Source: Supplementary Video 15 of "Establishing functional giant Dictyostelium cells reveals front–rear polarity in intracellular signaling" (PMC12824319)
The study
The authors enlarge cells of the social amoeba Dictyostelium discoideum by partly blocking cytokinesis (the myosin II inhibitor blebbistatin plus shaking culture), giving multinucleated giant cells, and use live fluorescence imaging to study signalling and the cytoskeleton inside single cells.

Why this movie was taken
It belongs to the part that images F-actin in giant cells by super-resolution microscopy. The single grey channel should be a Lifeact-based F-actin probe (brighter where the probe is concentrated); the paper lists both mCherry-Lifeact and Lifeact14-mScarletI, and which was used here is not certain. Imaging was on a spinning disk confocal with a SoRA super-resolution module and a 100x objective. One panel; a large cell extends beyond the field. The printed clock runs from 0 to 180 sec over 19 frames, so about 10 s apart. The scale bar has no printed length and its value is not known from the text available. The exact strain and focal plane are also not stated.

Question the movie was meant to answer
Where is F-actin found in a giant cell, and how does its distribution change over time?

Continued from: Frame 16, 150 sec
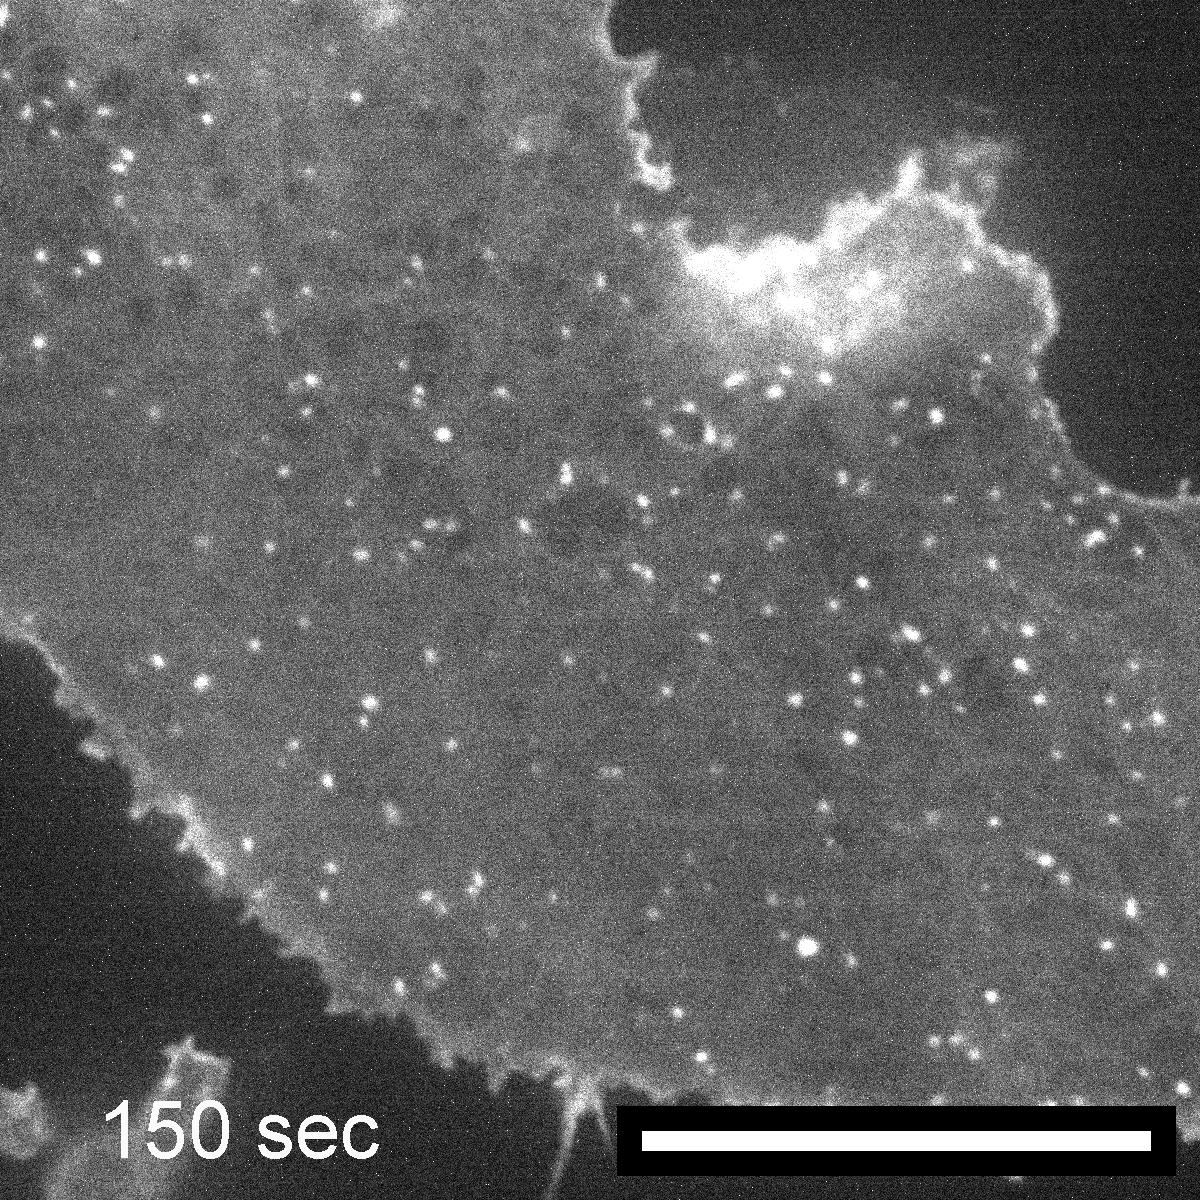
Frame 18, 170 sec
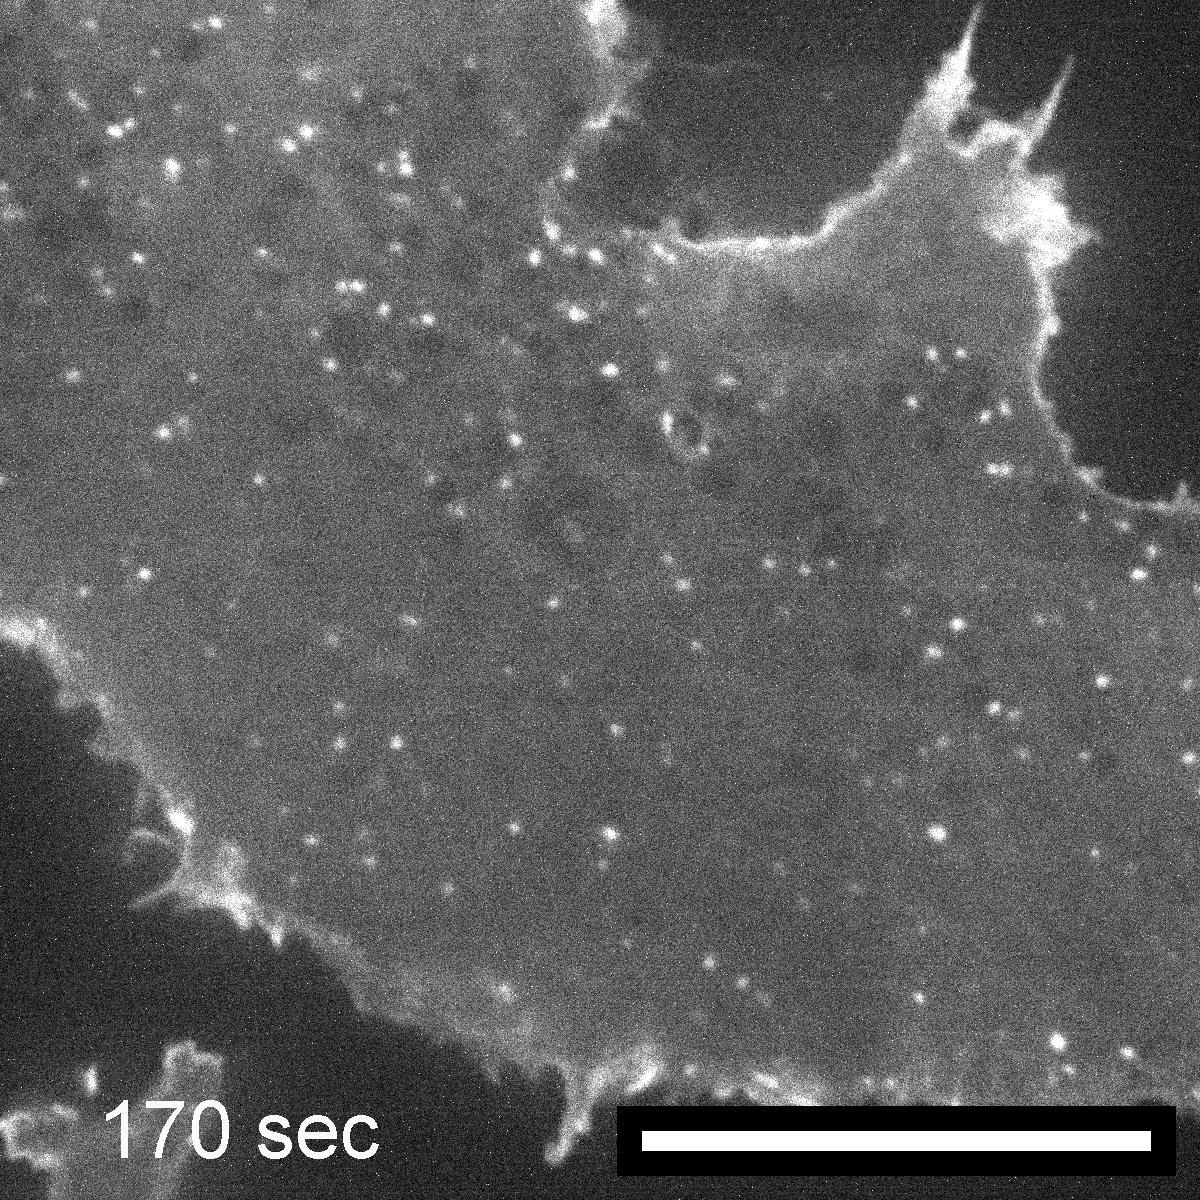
The giant cell has switched off its last large ventral assembly while pushing F-actin to the pseudopod's far end. By 160 sec dense actin survives only at the bay base and along the margin; by 170 sec the base keeps just a thin rim. Meanwhile two actin-rich folds grow at the tip, then give way to tapering spikes with a bright ruffle-like patch beside them. Local Arp2/3 activity probably shifted there, with bundled filaments forming the spikes, although folds drawn out as they retract could look similar.

At the bay corner, the margin curls and then hollows inward around a dark, rounded space, possibly a macropinocytic cup or simply retraction.

An F-actin-lined ring inland persists for at least 20 sec, outlasting most puncta; it may surround a vacuole or internalised macropinosome. Across the cell, the forked spike shortens to a thick stub with a knobbed end, as expected if a retraction fibre detaches, while short curved spikes appear nearby. Puncta thin out, so quiet ventral cortex does not always carry more of them, though focus could contribute.

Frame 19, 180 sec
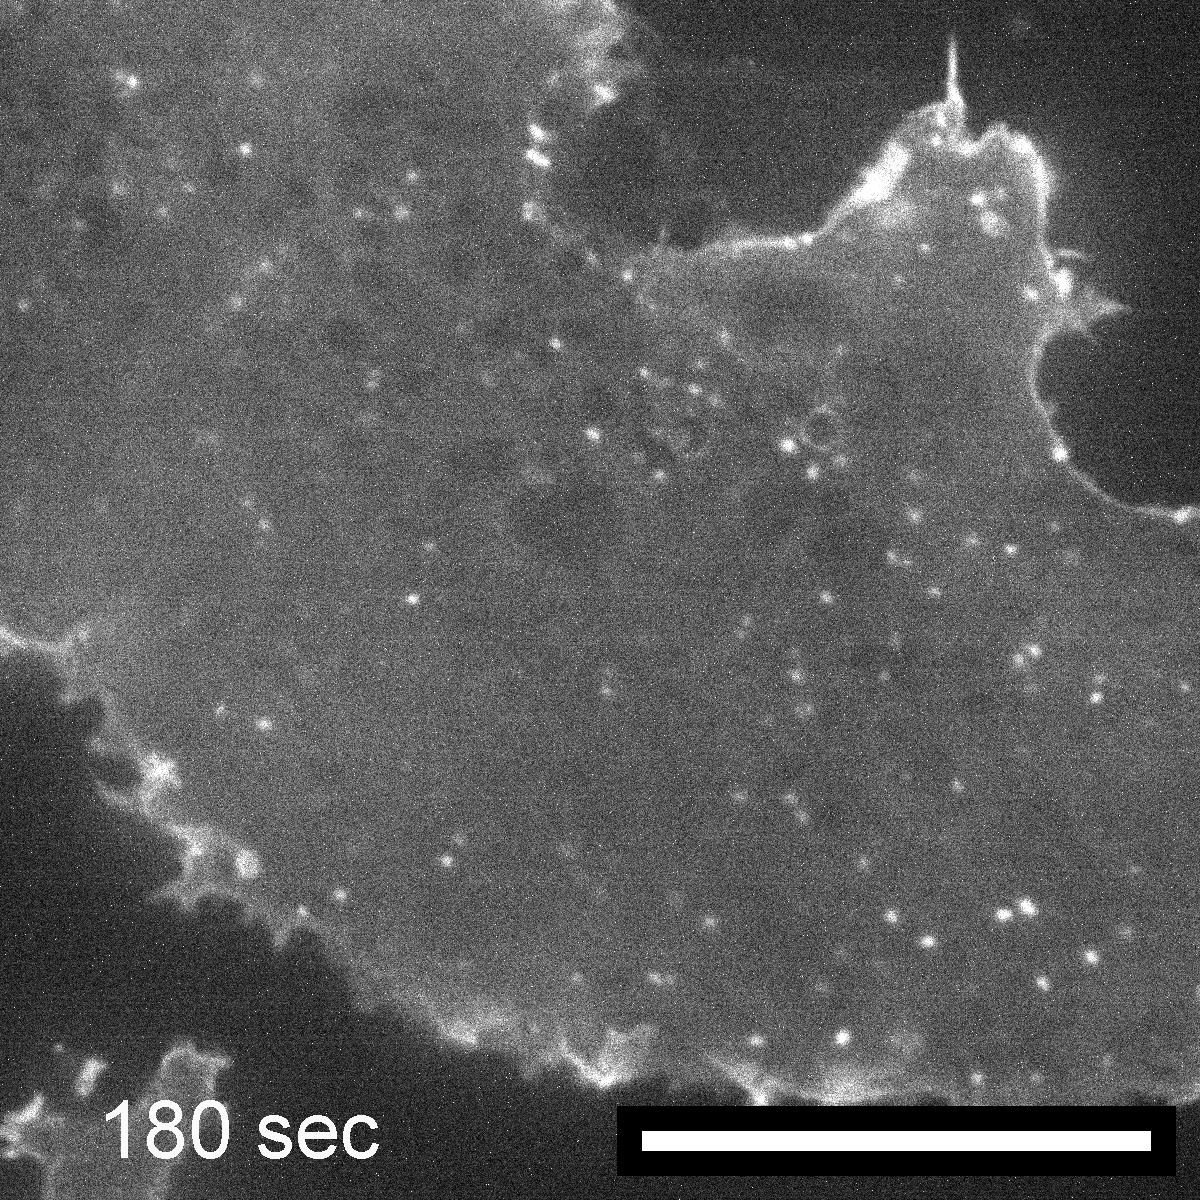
The giant cell ends the movie with its ventral cortex quiet and its F-actin confined mostly to puncta and the margin, where assembly keeps changing place. At the pseudopod tip, the ruffle-like patch gives way to a smooth rim and a new thickening builds on the bay-facing side. One spike disappears, the other thins, and the tip broadens between them, probably as branched actin assembly resumes there.

The inland ring dims in place while a second forms nearby. Separate vesicles or vacuoles may therefore gain and shed actin coats in turn, though vesicles moving through the plane could look alike.

The rounded hollow at the bay corner deepens and stays open, favouring retraction over a closing macropinocytic cup. The knobbed stub across the cell is gone, as expected if a retraction fibre detached and was withdrawn. Most puncta have again been replaced or moved, so the quiet cortex remains dynamic without starting another large ventral domain.

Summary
In this giant Dictyostelium cell, a quiet ventral cortex dotted with F-actin puncta passed through a period of large-scale, repeated actin assembly, then became quiet again. At 0 sec puncta lay over faint cortical actin. By 30 sec protrusions had bridged the bay and lacy clusters had formed; by 40 sec dense meshwork covered about half of the visible ventral face. From 50 to 110 sec this sheet broke into domains that ignited and dissolved locally. Most stretches of cortex stayed covered for 20 sec or less, but the bay-lobe core held for about 40 sec. Some domains flared in previously faint cortex, and two patches fired again at 90–100 sec after roughly 20–30 sec of quiet. Such behaviour fits an excitable system, probably Ras/PI3K driving Arp2/3 with delayed inhibition, though no signalling was imaged. By 120 sec most domains were gone and puncta were abundant; one edge domain fired briefly at 130 sec. A later assembly around the pseudopod sent clusters inland at 140 sec but failed to spread. From 160 to 180 sec F-actin concentrated along the margin, at the pseudopod tip and in spikes, while small rings appeared inland. The opposite margin retreated until about 150 sec, then largely stopped, leaving probable retraction fibres.

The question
The movie answers this partly. It clearly shows F-actin in ventral puncta (0, 120, 180 sec), transient lacy domains (40–110 sec), the pseudopod and its rim (80–180 sec), and marginal spikes and folds (50, 170, 180 sec). It also clearly shows the balance shifting from puncta to sheets and back to puncta plus margin. Very few puncta are found again in place 10 sec later, so most turn over faster than that or move. Stationary adhesion-linked actin dots last about 15–20 sec on average in ordinary cells (PMC9197732), so most of these are probably not such dots; clathrin-linked patches are a candidate. The movie does not establish whether domains travel or ignite separately. Ten-second frames do resolve a continuous moving actin front in a companion movie of this study, so the broken pattern here may be real, but fast local spread between frames cannot be excluded. The focal plane is unstated, so "ventral" is inferred. Lifeact alone cannot identify nucleators, and one cropped cell without a normal-sized control cannot show what depends on size.

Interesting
First, bright puncta in quiet cortex were about four times denser at 120–150 sec than at 40–70 sec, when sheets were extensive. Puncta and sheets may compete for actin or Arp2/3. Confidence is low: puncta began thinning by 10 sec, before the sheets, thinned again from 160 sec without them, and focus may vary. In ordinary cells PI3K inhibition suppresses waves while clathrin-linked patches persist (PMC2851664), so adding it here while imaging clathrin and Arp2/3 by TIRF would test this.

Second, the same cortex fired repeatedly: over 40% of the area covered at 40–60 sec was covered again by 130 sec, most often after 10–30 sec off. Recovery is therefore fast, and the later quiet is not simply a long refractory period; the drive to excite may have fallen instead. I am fairly sure of the repeats, unsure of the cause. The period began as the bay was covered, so new substrate contact might supply that drive, or the timing may be coincidence. Controlled contact, or optogenetic Ras activation at intervals, with PIP3 imaging, would test it.

Third, an F-actin ring stayed in place for at least 20 sec near the former pseudopod activity. It could be an actin-coated macropinosome or vacuole. I am fairly sure of the ring, unsure of its identity. Fluid-phase dextran with fast z-stacks would tell.

